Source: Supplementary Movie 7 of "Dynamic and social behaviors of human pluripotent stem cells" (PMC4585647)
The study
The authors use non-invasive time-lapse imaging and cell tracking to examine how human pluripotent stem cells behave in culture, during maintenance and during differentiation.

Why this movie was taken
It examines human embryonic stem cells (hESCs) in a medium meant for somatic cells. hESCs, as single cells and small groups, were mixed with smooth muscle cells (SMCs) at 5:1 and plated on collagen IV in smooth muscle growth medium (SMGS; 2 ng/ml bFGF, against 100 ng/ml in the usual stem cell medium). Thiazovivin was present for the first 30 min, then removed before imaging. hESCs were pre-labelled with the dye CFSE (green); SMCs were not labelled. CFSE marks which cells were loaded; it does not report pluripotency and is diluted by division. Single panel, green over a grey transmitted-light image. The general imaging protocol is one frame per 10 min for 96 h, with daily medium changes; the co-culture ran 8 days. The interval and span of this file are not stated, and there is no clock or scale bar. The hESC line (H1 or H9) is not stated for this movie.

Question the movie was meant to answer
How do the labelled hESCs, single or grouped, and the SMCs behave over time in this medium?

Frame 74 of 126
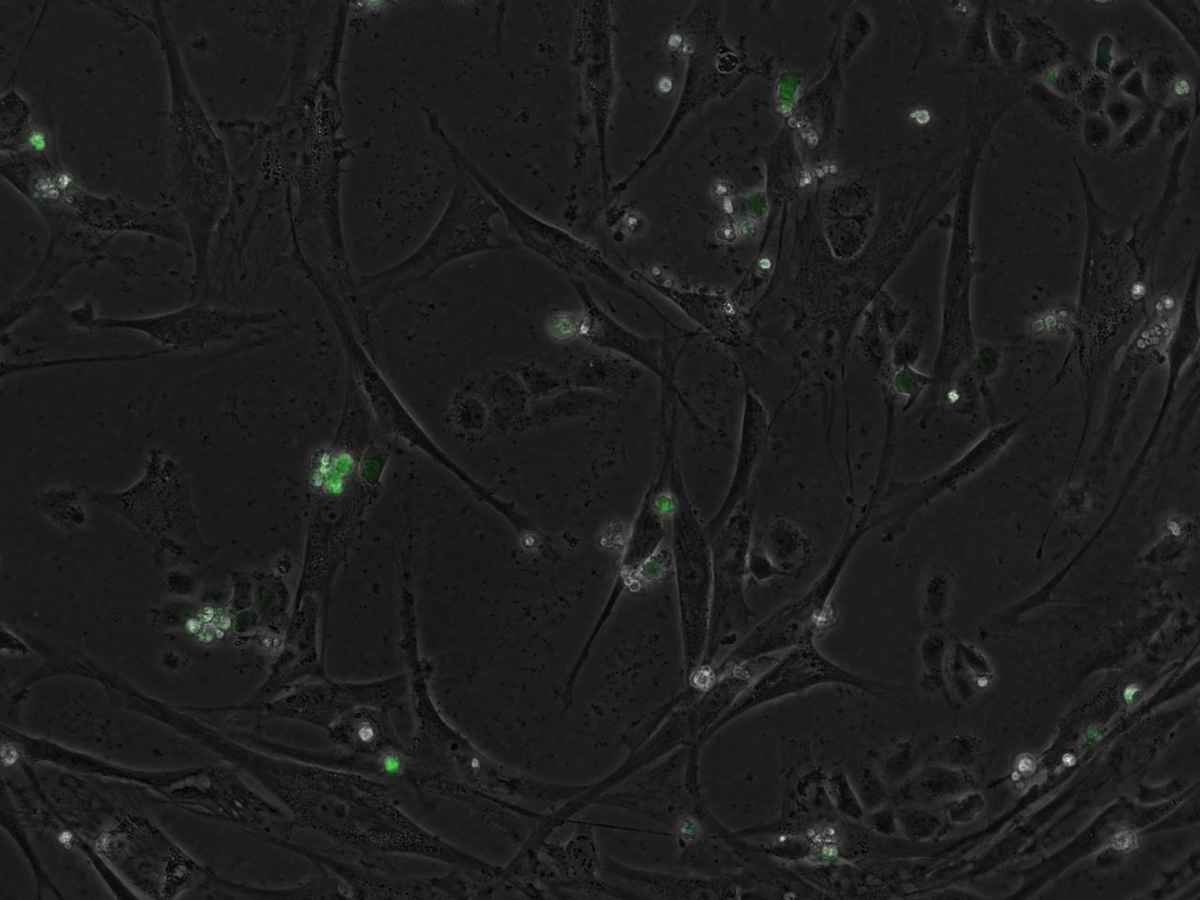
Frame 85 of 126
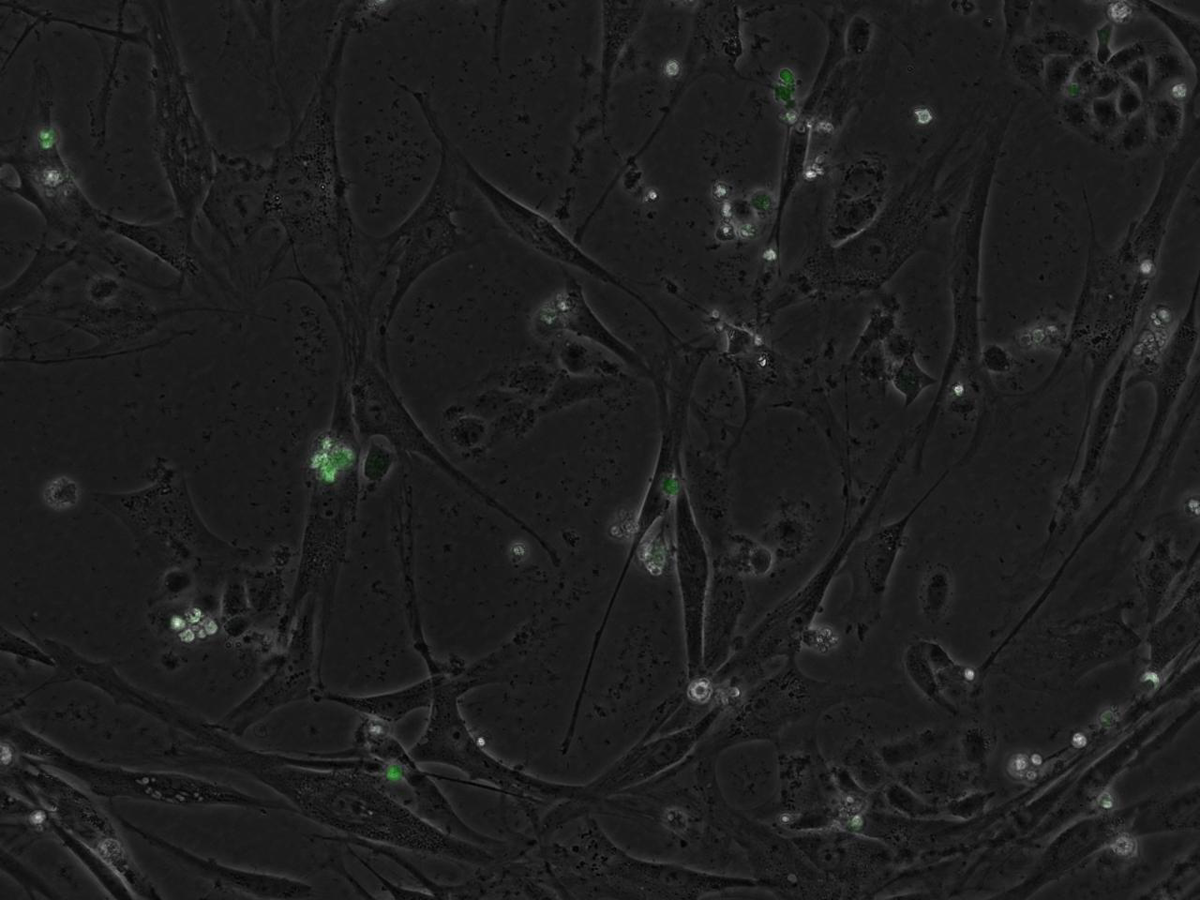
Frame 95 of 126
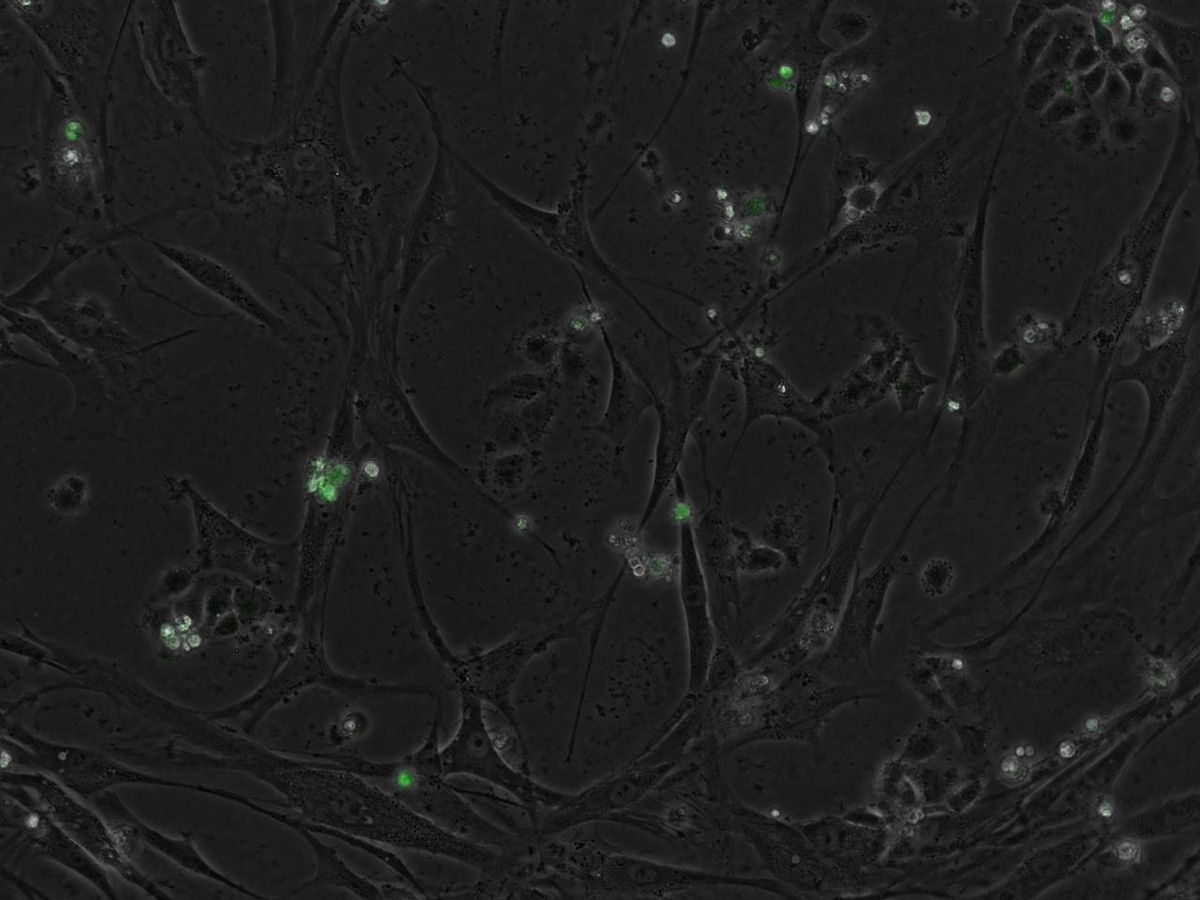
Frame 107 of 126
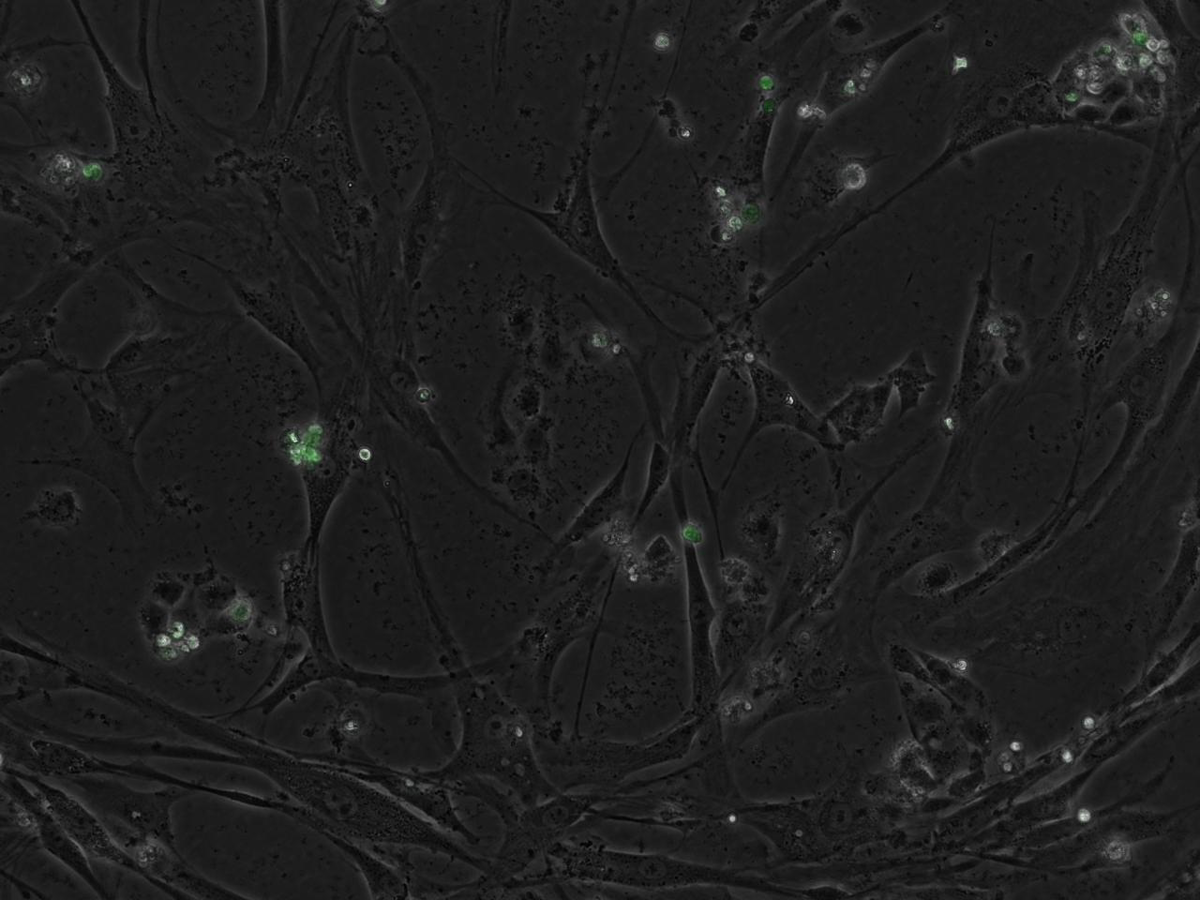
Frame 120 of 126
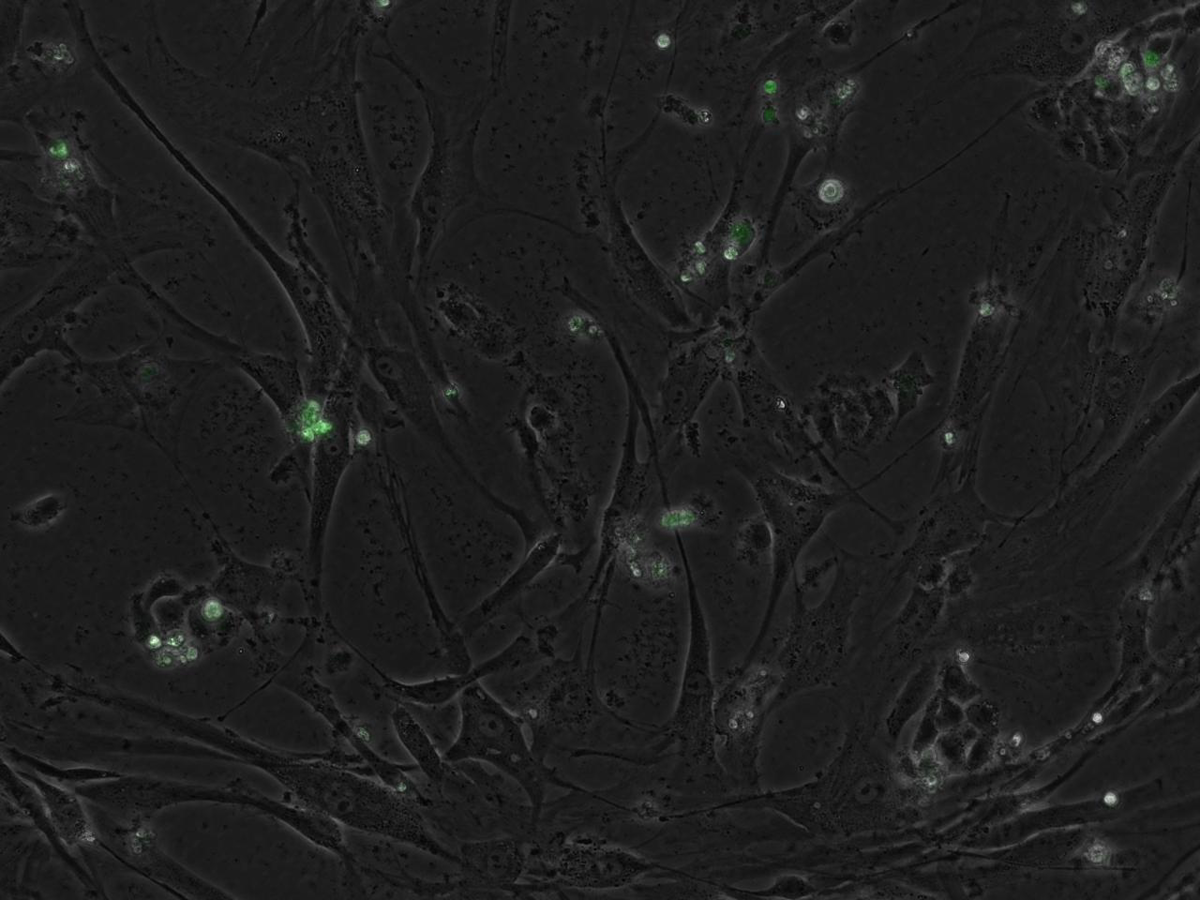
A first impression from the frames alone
Long-stationary debris is captured only after delayed SMC contact, carried to the cell body, stalls there and loses its refractile rim. Seen: the body sits almost still from frame 1. The SMC process reaches and passes it at about frames 72-86 with little lasting effect. Between frames 97 and 107 it travels along the process to beside the SMC nucleus, then nearly stops. By frames 111-126 it is smaller, with focal CFSE and little refractile rim. Notes described the transport but not the delay, the perinuclear arrest or the change in appearance. Established: phagocytic cargo is often carried rearward on actin flow or inward along microtubules, then held near the nucleus. Inference: SMCs may be clearing hESC corpses here, with a slow recognition step. Surface transport that ends where rearward flow stops is the main alternative.

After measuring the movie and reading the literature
Muscle cell drags debris inward, then loses it
In one case, a small round piece of debris slid along a smooth muscle cell's long arm to the side of its cell body and then ended up at a neighbouring cell, and the images cannot show that it was ever swallowed.

The tests that would decide uptake (membrane label with depth sections, pH-sensitive dye, inhibitors) cannot be run on this file. What remains is one body whose path is measurable and whose location, inside or outside a cell, is not.

Dead human embryonic stem cells litter this co-culture with smooth muscle cells (SMCs). The first reader proposed that an SMC captures a debris body after slow recognition, carries it to its nucleus and starts to clear it. The inward journey is real in 1 of 1 body followed. It lies almost still for 71 frames, then in frames 97-105 runs 137 px along an SMC process, nearly straight. Over those frames the process tip shifts 4 px net, the nucleus about 18 px, and bare ground beside it under 1 px per frame, so retraction or drift does not explain the run. A second labelled body glides 127 px along another process in frames 34-50; its direction relative to that cell's nucleus is unknown.

The rest needs correction. There is no evidence of slow recognition: nothing touched the body before about frame 72, and the first contact pulled it 18 px within one frame, then let it go. It rejoined the process at frames 86-87. It stopped at the cell margin level with the nucleus, 26-32 px away, but at frame 117 moved outward and by frame 126 was about 70 px from that nucleus, within the outline of a neighbouring process. Its outer ring and halo did not shrink.

Some measurements go against a purely external reading. The core dimmed from 47 to 23 at the stop, partly recovered on leaving, and fell again to 18. Only 3 of 33 near-stationary objects dimmed this much, or 2 of 12 bright ones, in an unchecked control. The body/cluster green ratio rose slowly. The cell edge is interrupted at the body in frames 112-116, which a partial cup could give.

I favour adhesive transport on the cell surface or edge (about 60%); actin coupling is inference, compatible with published bead speeds (PMC5299216). Uptake by the first cell is about 10%, and beginning uptake by the second about 15%.

The paper does not report debris handling in its text, Figure 5 or supplement text. SMCs reeling in and engulfing debris and dead cells is published (PMC5088226). What is left is one attach-release-reattach sequence ending at a neighbour, with no replicate: an ordinary case of a known behaviour.

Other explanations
(1) Uptake by the first SMC with arrest near its nucleus (the reader's reading), about 10%. For: inward run, stop, core halved, edge interrupted at f112-116, and SMCs phagocytose debris (PMC5088226). Against: outside the edge at f106-110, outer ring kept, core partly recovers and the body leaves at f117.
(2) Uptake beginning in the second cell after f118, about 15%. For: second fall in core brightness to 18 by f126, and the body lies within that process's outline. Against: ring still present; the file ends.
(3) Mechanical pushing, dragging or elastic pull without active surface flow, about 14%. For: three one-frame jumps of 18-20 px (f72-73, f86-87, f116-117). Against, for the run only: straight travel along a process whose tip is nearly still, with bare ground moving 0.1-0.6 px per frame.
(4) Drift, splice or tracking artefact, about 1%: frames continuous, drift small.
(5) Slow recognition: not testable. No process touched the body before about f72, and the first contact attached within one frame and then let go.

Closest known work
Nearest: PMC5088226 (opened), Sandison 2016. Time-lapse shows SMCs reeling in debris, engulfing a dead neighbouring cell, and clustering ingested beads around the nucleus; a fragment cast off by one SMC is later engulfed by another cell. Same: SMCs, debris, reeling in. Differs: uptake shown there, not here. Left as new: one instance of attach, release, re-attach, inward run, and departure to a neighbour.
PMC5299216 (opened): beads carried rearward on the 3T3 lamellipodial surface at actin-flow speed. Differs: 1 um beads, mechanism tested.
PMC3485219 (opened): delayed phagosome maturation for apoptotic-type particles; relevant only if uptake occurred.
Abstract only: PMC10820749 (dying cells passed from Muller glia to microglia); PMC2518865 (retrograde particle transport on protrusions).

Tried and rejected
Drift and splices: too small. Process retraction or whole-cell shift: tip net 4 px, nucleus about 18 px against 137 px. First automatic track in f111-116 was pulled onto the bright cell edge and was re-seeded by eye. Confusion with the corpse beside the green cluster from f93-95: a separate object. CFSE change as proof of uptake: mostly display flicker, though a slow ratio rise remains unexplained. Automated searches rank this body first in the main movie but also return many cell edges (89 runs main, 91 fibroblast), so they give no rate and only a weak negative. My earlier statement that the body is outside the edge throughout f106-116 was narrowed to f106-110 after a check.

